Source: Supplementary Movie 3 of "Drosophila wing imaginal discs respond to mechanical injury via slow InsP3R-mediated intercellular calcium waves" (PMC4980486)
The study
The authors film calcium signalling in Drosophila larval wing imaginal discs, both cultured outside the body and inside living larvae, and test how discs respond to mechanical stress and which genes are involved.

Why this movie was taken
It is one of the recordings made inside a living larva after mechanical injury. The larva is glued to a slide with double-sided tape, and the disc is struck with blunt forceps through the cuticle without piercing it. The calcium sensor GCaMP6s is driven in the wing pouch by nubbin-Gal4 (grey, brighter when calcium rises). The genotype is not given for this movie; it is probably the control, nub>GCaMP6s crossed to yw. Widefield fluorescence, single panel. The printed clock runs from 0 to 1540 s, about 10 s per frame over 155 frames (the methods state 6 s for this setup). When the strike happened relative to 0 s is not stated. The larva is alive and can move. Scale bar 100 µm.

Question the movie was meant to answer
Does calcium in the wing pouch change over the minutes after mechanical injury in the living larva, and if so where, when and how?

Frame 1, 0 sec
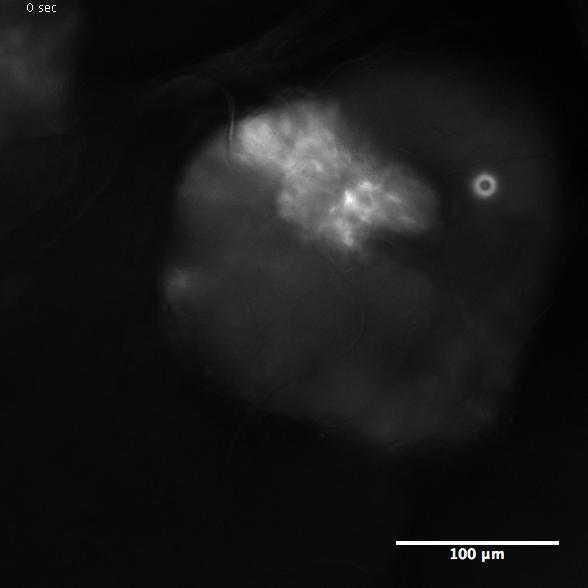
The wing imaginal disc is an epithelial sac inside the larva, bathed in haemolymph, and its pouch, a folded single-layered columnar epithelium under a thin peripodial layer, will become the wing blade. Pouch cells keep cytosolic calcium low by pumping it into the ER and out of the cell. In wing discs generally, stress or damage can activate phospholipase C; the IP3 it makes opens ER receptors, and gap junctions can pass the signal between neighbours. GCaMP6s, driven by nubbin-Gal4, reports calcium in the pouch, so the experiment asks whether a blunt blow through intact cuticle sets off such signalling, and whether it stays local or spreads.

At 0 s the pouch is already uneven. A continuous patch of cells roughly 130 µm long, off to one side, shows strong GCaMP6s signal with cell-scale hot spots, a much weaker focus sits at the disc's edge, and most of the remaining tissue is dim. The patch is probably a group of cells with raised calcium, perhaps those hit hardest, since the strike may well precede this frame. Tissue folding, focus or uneven sensor expression could also brighten it; only a change over time, such as spread or decay, will separate these from calcium.

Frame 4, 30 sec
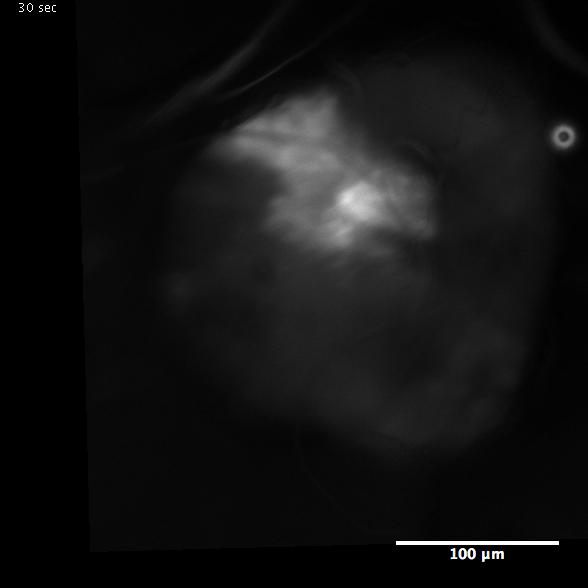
The pouch cells in the patch keep their strong GCaMP6s signal without passing it on. Over 30 s the patch holds nearly the same outline and its neighbours stay dim. In the cultured disc filmed for the same study, wave fronts travel at about 0.3 to 0.9 µm/s, so an advancing front should have gained 10 to 25 µm by now, whereas these margins move by less than about 8 µm. This argues against a wave currently leaving the patch, and fits either calcium held up by continued release or entry, or a slow decline as pumps clear it.

The part of the patch nearest the disc's edge dims modestly, the weak separate focus nearly fades, and the brightest cells stay bright in the patch's inner part. Calcium may be starting to fall in the outer cells, but the larva moved and the tissue lost focus, which also merged the cell-scale hot spots, so this fading is not yet secure evidence of recovery. Uneven sensor expression also remains possible.

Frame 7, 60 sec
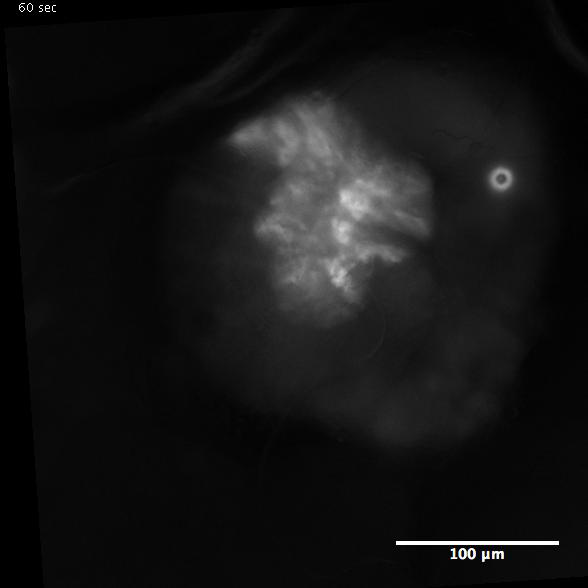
Pouch cells are now passing a calcium rise to their neighbours. GCaMP6s switches on in previously dim tissue on the patch's inner side, away from the disc's edge, and the front advances from 40 s on, covering roughly 35 µm by 60 s, or a little over 1 µm/s. The tissue also came into better focus, but refocusing alone would not push one margin steadily forward while the opposite flank stays put. The standstill at 30 s was therefore a pause before this tissue was recruited, and uneven sensor expression becomes a poor explanation for the newly bright cells.

The speed is at or slightly above that of waves in the cultured disc of the same study, so the likely relay is IP3 crossing gap junctions and opening ER stores in each next cell. The front is ragged and one-sided, which suggests cells differ in coupling or readiness to release; the fixed flank may be a fold or an expression boundary. Cells behind the front mostly stay bright, so calcium is rising faster than pumps clear it.

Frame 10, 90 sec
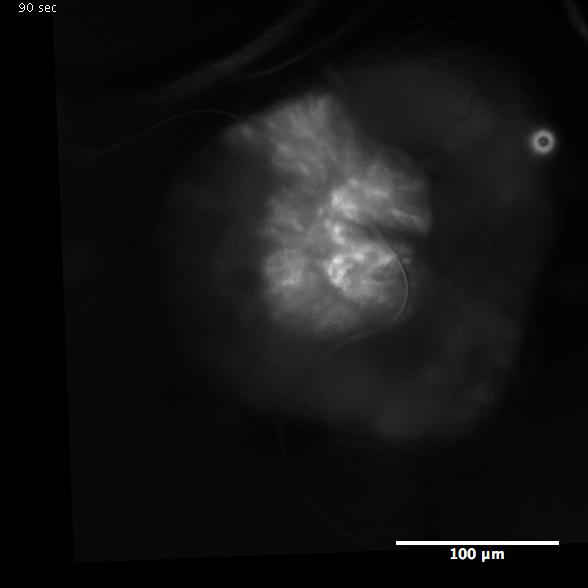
The calcium rise keeps spreading cell to cell and fills the pouch tissue that was still dim. The bay between two bright arms at 60 s is closed by 90 s: GCaMP6s lights cells from the arms inward, moving about 30 µm in 30 s, or roughly 1 µm/s. This fits the same gap-junction relay of IP3, with bypassed cells recruited from several sides. The tissue blurred briefly at 80 s, but the newly lit cells are sharp and bright at 90 s, so they are not a focus effect.

The lit region now has a rounder outline, and its older flanks have not moved. Probably the wave is nearing the edge of the nubbin domain, in which case much of the dim surround lacks sensor and spread there would be invisible. A narrow dark cleft persists, probably a fold.

The first-lit tip near the disc's edge is dimmer, perhaps as pumps begin clearing calcium, though the larva's movement leaves this uncertain.

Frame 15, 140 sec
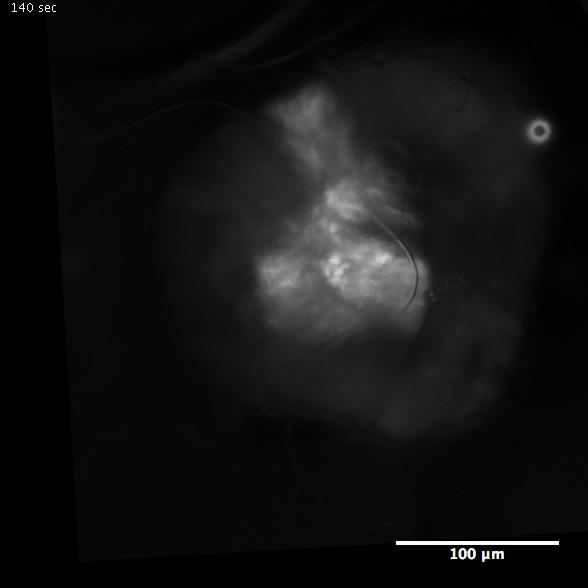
The pouch is now recovering where the calcium rise began, while the last dim cells are still being recruited on the opposite side. GCaMP6s fills the remaining corner of the lobe beyond the cleft within about 20 s, advancing roughly 15 µm at about 0.7 µm/s. It then stops at a smooth margin that holds to 140 s, which supports a boundary of the nubbin domain or a hinge fold there, as cultured discs show waves halting at hinge folds [PMC5317010], though the wave could also simply end.

Meanwhile the first-lit tip near the disc's edge goes dim, and from 120 s a dark notch eats into the neighbouring flank, reaching about 30 µm inward. The lobe on the other side of the cleft also fades. Because other cells stay bright or brighten in the same sharp frames, focus alone cannot explain this, so the dimming I doubted at 90 s now looks like real recovery.

Probably IP3 is broken down and release ends, letting SERCA and plasma-membrane pumps win. The central cells stay bright, perhaps through prolonged release, or because folded tissue or higher sensor expression adds signal.

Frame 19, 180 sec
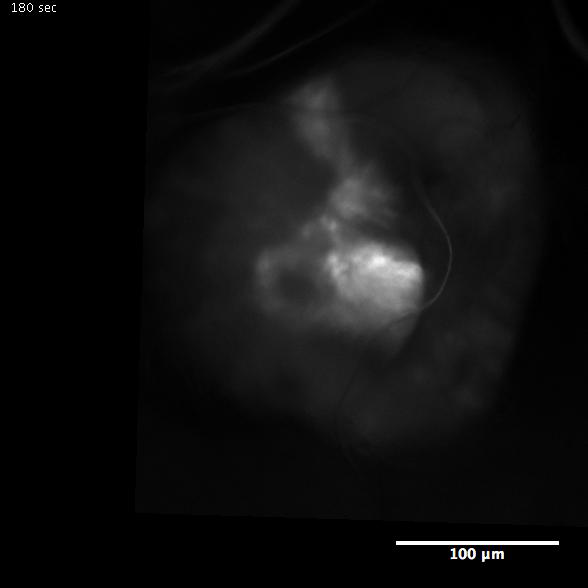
The pouch cells are recovering unevenly. GCaMP6s fades fairly steadily through the arm toward the disc's edge and the adjoining lobe above the cleft, although their outlines persist. The lobe beyond the cleft, which lit last, stays bright and brightens slightly near its smooth margin. Later-recruited cells still holding calcium while earlier ones clear it fits a wave followed by pump-driven recovery. Stronger or longer release there is also possible, and so is thicker folded tissue.

On the flank opposite that margin, a dark area about 25 µm wide with a lit rim appears by 180 s, but these cells have probably not cleared their calcium. A round dark body overlies the disc: it sits just outside the lit flank at 130 and 170 s and lies within it at 180 s, so it shades cells that are still raised. It is probably something in or under the cuticle that shifts as the larva moves. The notch seen at 140 s lies away from this body, so recovery there stands. No new front is visible.

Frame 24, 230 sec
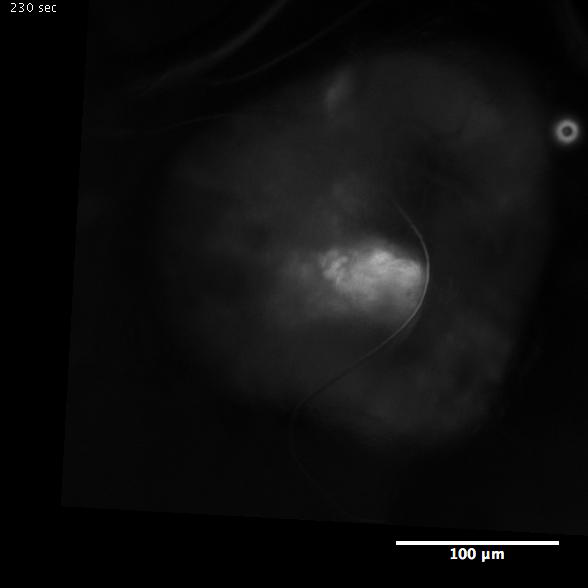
Most of the pouch has now cleared its calcium, and only the last-recruited lobe still holds it high. GCaMP6s falls sharply in the lobe above the cleft and the middle of the arm between 190 and 210 s, leaving almost no signal there by 230 s. A small focus at the arm's outer tip lasts longest of that region, so recovery does not strictly follow the order of recruitment. The larva shifted around 200 s, but the surviving lobe shows cell-scale texture from 210 s while its neighbours stay dim, which makes a focus change a poor overall explanation.

The shaded flank also fades to a diffuse glow and stays low after the overlying dark body has moved off it by about 210 s, so its cells have now truly recovered, later than the hole at 180 s suggested. The remaining lobe dims modestly and shrinks to roughly 60 by 35 to 45 µm, so its cells are probably starting to clear too. Pumps now appear to outpace release nearly everywhere, and no new wave is visible.

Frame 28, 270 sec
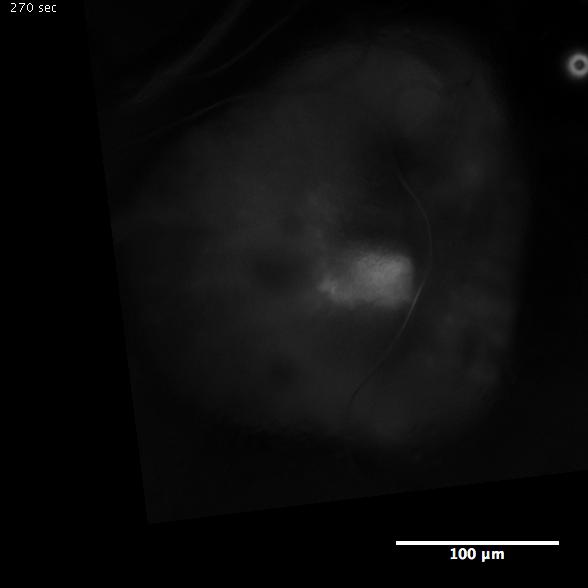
The last-recruited cells are now clearing their calcium slowly, while the rest of the pouch stays low and no new wave starts. GCaMP6s dims across the surviving lobe between 250 and 270 s, and the lobe narrows to about 57 by 36 µm. Its fine texture is still resolved at 260 and 270 s, so loss of focus alone does not explain the dimming. The bright hot spots at its inner end also even out. The small focus at the arm's tip is gone by 250 s, so that late holdout has probably recovered too.

These cells have stayed bright for more than two minutes since the wave reached them, much longer than a brief release followed by pumping should last. Lingering IP3 or continued calcium entry could sustain them, though denser folded tissue or more sensor could exaggerate the difference.

The lobe's smooth margin stays sharp even as an overlying curved strand, perhaps cuticle or trachea, shifts away from it. The margin therefore belongs to the disc, either a nubbin boundary or a fold.

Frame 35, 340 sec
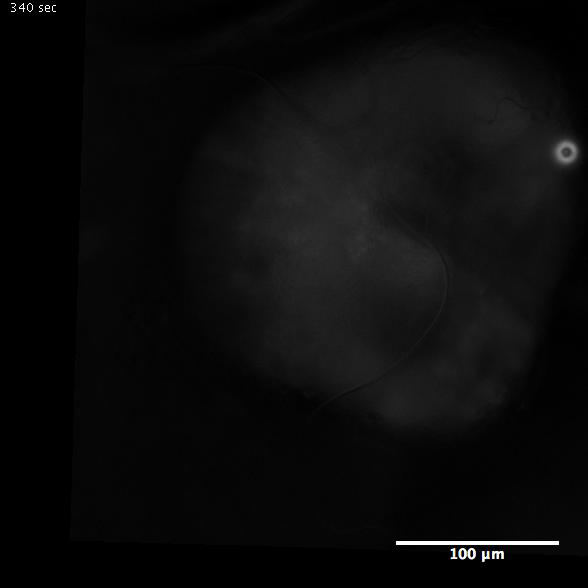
The last pouch cells holding calcium have now cleared nearly all of it, so the wave has run its course and the whole pouch is close to rest. GCaMP6s in the surviving lobe falls step by step from 270 s, is faint by 320 s and barely stands out from the surrounding tissue at 340 s. The lobe mostly fades in place, without a dark front crossing it, so its cells are probably each pumping calcium into the ER and out of the cell as release or entry winds down.

The larva keeps shifting, and lost focus may speed the apparent fall, but fine texture survives to about 300 s while the lobe is already dimmer. Because these cells become so dim, extra sensor or thicker folded tissue cannot by itself explain their long brightness. They probably held calcium high for roughly three minutes. No second wave appears, though whether cells are refractory or simply unstimulated cannot be told.

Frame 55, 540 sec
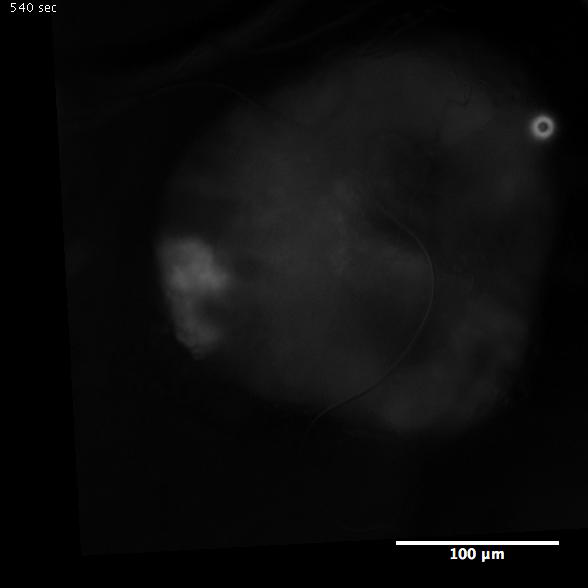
Pouch cells are launching a second calcium rise after a quiet period of nearly two minutes. GCaMP6s stays near baseline through 440 s, then a focus about 10 µm wide lights close to the disc's edge at 450 s. It lingers without growing until 480 s, then expands to roughly 30 by 35 µm by 500 s and about 45 by 75 µm by 540 s. The front advances at about 0.6 µm/s, slower than in the first wave. Surrounding tissue barely changes, so refocusing does not explain it.

Growth from a focus supports cell-to-cell relay, probably again IP3 through gap junctions; the lag before expansion suggests a small group must pass a threshold before it recruits neighbours. A dark bay in the inner side at 540 s lies in tissue already bright at 520 s, so a dark body overlying the disc probably shades it.

The focus lies close to the weak one present at 0 s, so the first wave may have begun at the same site. If so, these cells have refilled their stores and are no longer refractory. The trigger is unknown: lingering injury signals, larval movement or spontaneous activity could each restart release.

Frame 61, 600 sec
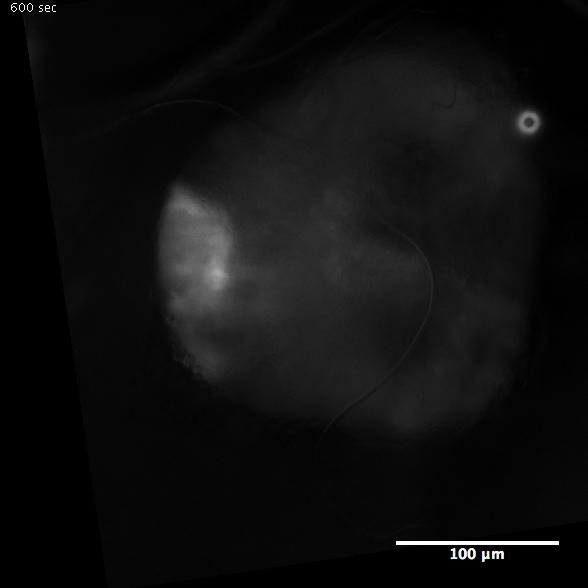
The second calcium rise keeps spreading along the disc's edge, first quickly and then slowly. Between 540 and 560 s GCaMP6s gains roughly 20 to 25 µm along the edge, about 1 µm/s, which fits the same probable IP3 relay through gap junctions. From 570 to 600 s the front slows to about 0.3 µm/s but does not halt, and the lit strip is then roughly 120 µm long.

The advancing front, ragged at 550 s, becomes a straight, oblique margin, and the inner margin stays about 45 µm from the disc's edge. Cells on the inner side probably meet a fold or the limit of nubbin expression, though poorly coupled or refractory neighbours could also hold the relay back. In cultured discs, hinge folds confine waves in this way [PMC5317010].

Cells inside keep calcium high, with a persistent hot spot at the inner margin. The opposite end dims at 580 s, brightens at 590 s and dims again at 600 s as a dark body overlying the disc slides across it, so these swings do not report calcium, and clearance there is not established.

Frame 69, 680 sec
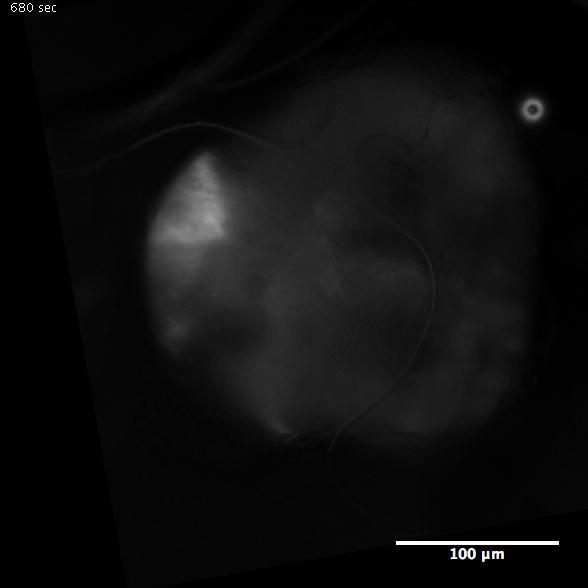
The second calcium episode is now a travelling band: its older side recovers while its leading end recruits new cells. GCaMP6s falls first through the body of the patch. The hot spot at the inner margin shrinks to a thin rim by 640 s and is gone by 670 s. Edge cells at the starting site fall from near their peak at 610 s to under a third by 690 s, so this clearance is real rather than shading.

The leading cells form a wedge about 45 by 55 µm. Allowing for the disc's slow turning in the view, the front has gone roughly 30 to 35 µm farther along the edge since 600 s, about 0.4 to 0.5 µm/s. The wedge's base is strikingly straight from 630 s and, from 660 s, stays in one place on the disc. A fold or compartment boundary probably lies there, separating cells that differ in release timing or coupling. IP3 probably persists in the wedge while pumps win across the line. No front re-enters the cleared cells, consistent with refractoriness.

On the other side of the starting site, a faint crescent lights along the disc's edge by 680 s, either a slow spread in the opposite direction or a separate weak start.

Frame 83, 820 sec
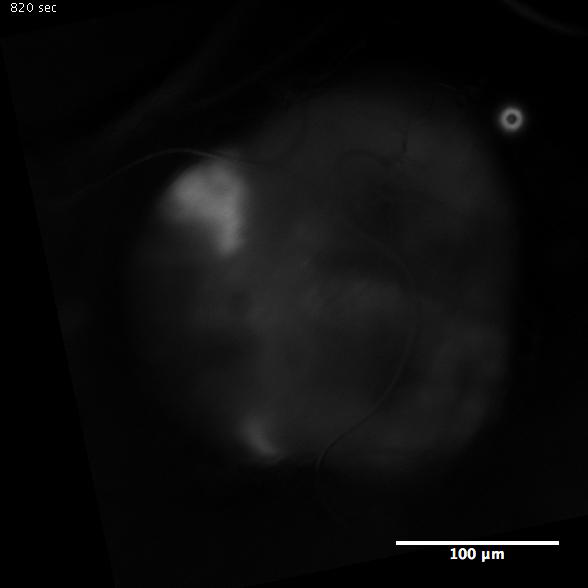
The cells reached last in the second episode still hold calcium high, but recovery has now begun inside their wedge. GCaMP6s stays bright through most of it until 750 s, then fades at the corner along the disc's edge and is nearly gone there by 800 s. The inner cells remain bright, having held calcium for over two minutes. Persistent IP3 or continued entry probably sustains them. The straight base keeps its place on the disc to about 750 s and then dissolves as the cells behind it clear, so release differed across it only for a time, which leaves a fold or compartment boundary possible but unproven.

Between 800 and 820 s the wedge's inner side grows a narrow arm, roughly 10 µm beyond what larval movement explains. This may be renewed relay, though the blurred frame leaves a change in tissue tilt possible.

Along the disc's edge beyond the original starting site, the faint crescent measures about 20 to 25 by 35 to 45 µm, is brightest at 780 to 790 s and persists to 820 s. Its dips at 770 and 800 s coincide with a small dark body crossing over it, so its cells have probably stayed raised for more than two minutes without recruiting tissue inward.

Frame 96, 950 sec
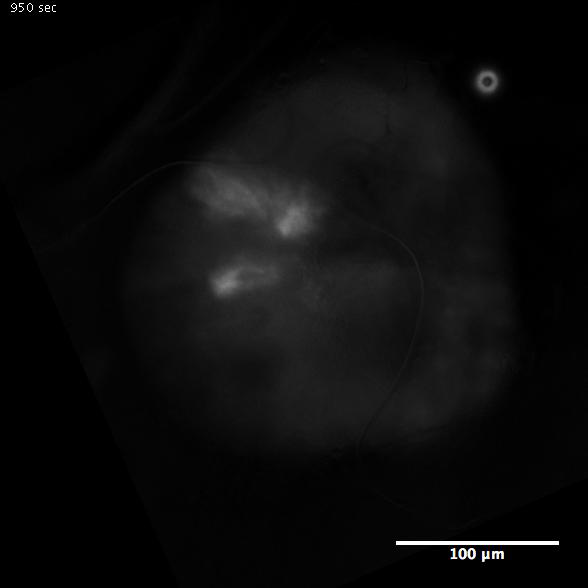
Pouch cells are relaying calcium inward while the wedge behind them clears and a separate group starts its own rise. The arm I doubted at 820 s persists and broadens, and by 880 s its inner end is the brightest part of the patch. GCaMP6s then appears in cells farther from the disc's edge, as a protrusion at 910 s and a bright cluster at 930 and 950 s. The front gains roughly 27 to 30 µm between 880 and 930 s, about 0.6 µm/s, close to the pace of this episode along the edge. The wedge's middle falls through half its peak by about 830 s and is near baseline by 900 s, after roughly three minutes raised, so the bright patch is a moving pulse and not one fixed group of cells.

Across a dark gap of about 20 µm, a focus at 920 s becomes a strip about 40 µm long by 950 s, brightest at its outer end. Nearby tissue barely changes, so refocusing is unlikely. The strip may be an independent start, or relay through a fold hidden from view.

The crescent at the disc's edge fades by 880 s without spreading inward, so it started no wave of its own, though tilt may have hidden it.

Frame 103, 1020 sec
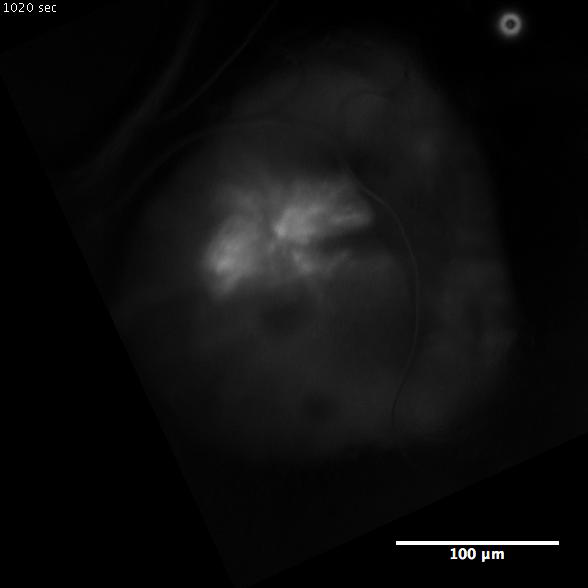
The pouch's two active groups have joined into one continuous calcium rise, and the relay has sped up. From 950 to 980 s GCaMP6s fills the roughly 20 µm gap, mostly as the strip broadens toward the older patch while its outer side stays nearly fixed. The gap cells were therefore able to respond but had not yet been recruited, which weakens my idea that a hidden fold separated the groups. An independent start for the strip is now likelier.

The bright inner cluster also recruits cells, pushing a lobe about 25 µm farther inward by 1000 s (about 0.5 µm/s), then holding there. Probably IP3 now reaches cells that have refilled their stores, though a fold or refractory cells could set the stop. A second arm below a dark cleft lengthens only at 1020 s, as the larva shifts, so tilt may explain it. The cleft recalls the first wave's, suggesting overlapping territory.

The oldest cells near the disc's edge have faded to a diffuse glow, probably starting to clear calcium.

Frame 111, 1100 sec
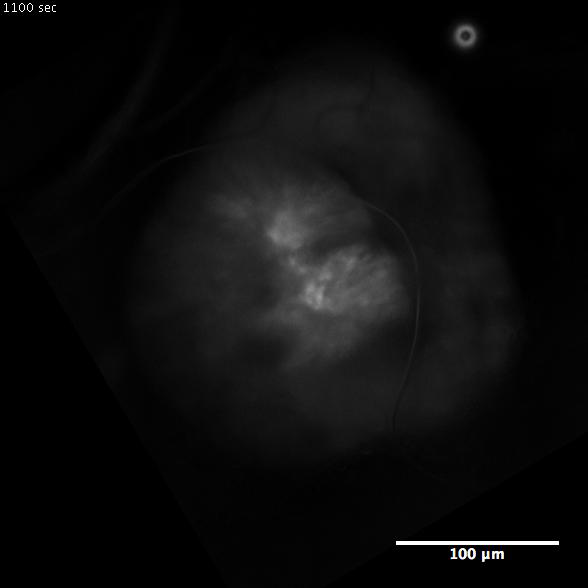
Pouch cells on the far side of the dark cleft are now joining the calcium rise, while those on the opposite flank clear theirs. At 1050 s GCaMP6s shows faint, separate signal beyond the cleft. By 1060 s an arc of cells surrounds a dark centre, and that centre, roughly 25 to 30 µm across, fills from its rim by about 1090 s, closing at near 0.5 µm/s. The larva shifts, but steady filling in textured tissue is hard to explain by tilt. Bypassed cells are thus recruited from around them, as in the first wave, probably by IP3 through gap junctions. The intervening tissue was still dim at 1050 s, favouring a new start, though relay through a hidden fold is possible.

The new lobe measures about 60 by 40 µm and occupies the same place beside the persistent cleft as the first wave's last-recruited lobe. These are therefore very probably the same cells, able to respond again about 16 to 17 minutes after they first lit.

The opposite flank fades from 1050 s to a faint glow, and the inner cluster persists but dims. The second arm did not keep lengthening after 1020 s, so tilt probably explained it.

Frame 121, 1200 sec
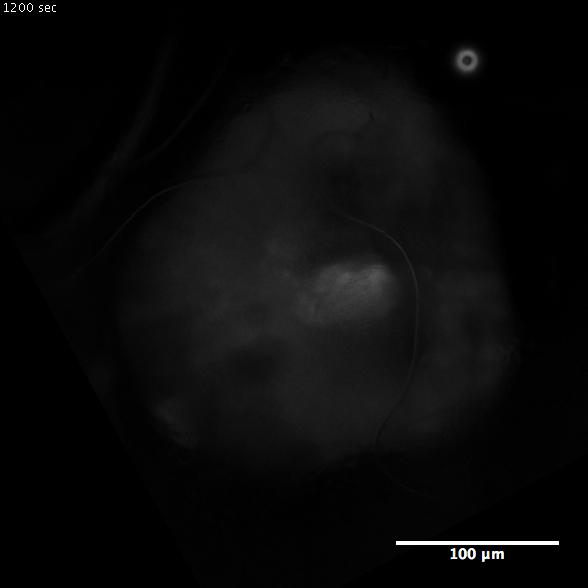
Most pouch cells in this latest episode clear their calcium, leaving the lobe beyond the cleft as the last holdout. The flank beside the lobe shows raised GCaMP6s at 1130 and 1140 s, but a dark body overlying the disc lies against or over that flank until then. At 1130 s the body leaves a hole with a bright rim in nearly the place it did at 180 s. When these cells lit is therefore hidden, and they may have joined with the lobe. The flank fades from 1150 s as the body moves aside, so its clearance is real.

The inner cluster across the cleft fades steadily, while the lobe stays bright to 1180 s and dims only by 1200 s, still textured. Its late clearance repeats the first wave. This time it stays above half its peak for only about two minutes, no longer than most cells of this episode, so it is last to clear mainly because it was last to be lit.

At the disc's edge a faint crescent appears at 1200 s. The disc has turned by roughly 30 to 40° in the view since 450 s; allowing for that, the crescent lies where the second episode began, and about 75 µm from the edge crescent that faded by 880 s. It is not yet a confirmed initiation.

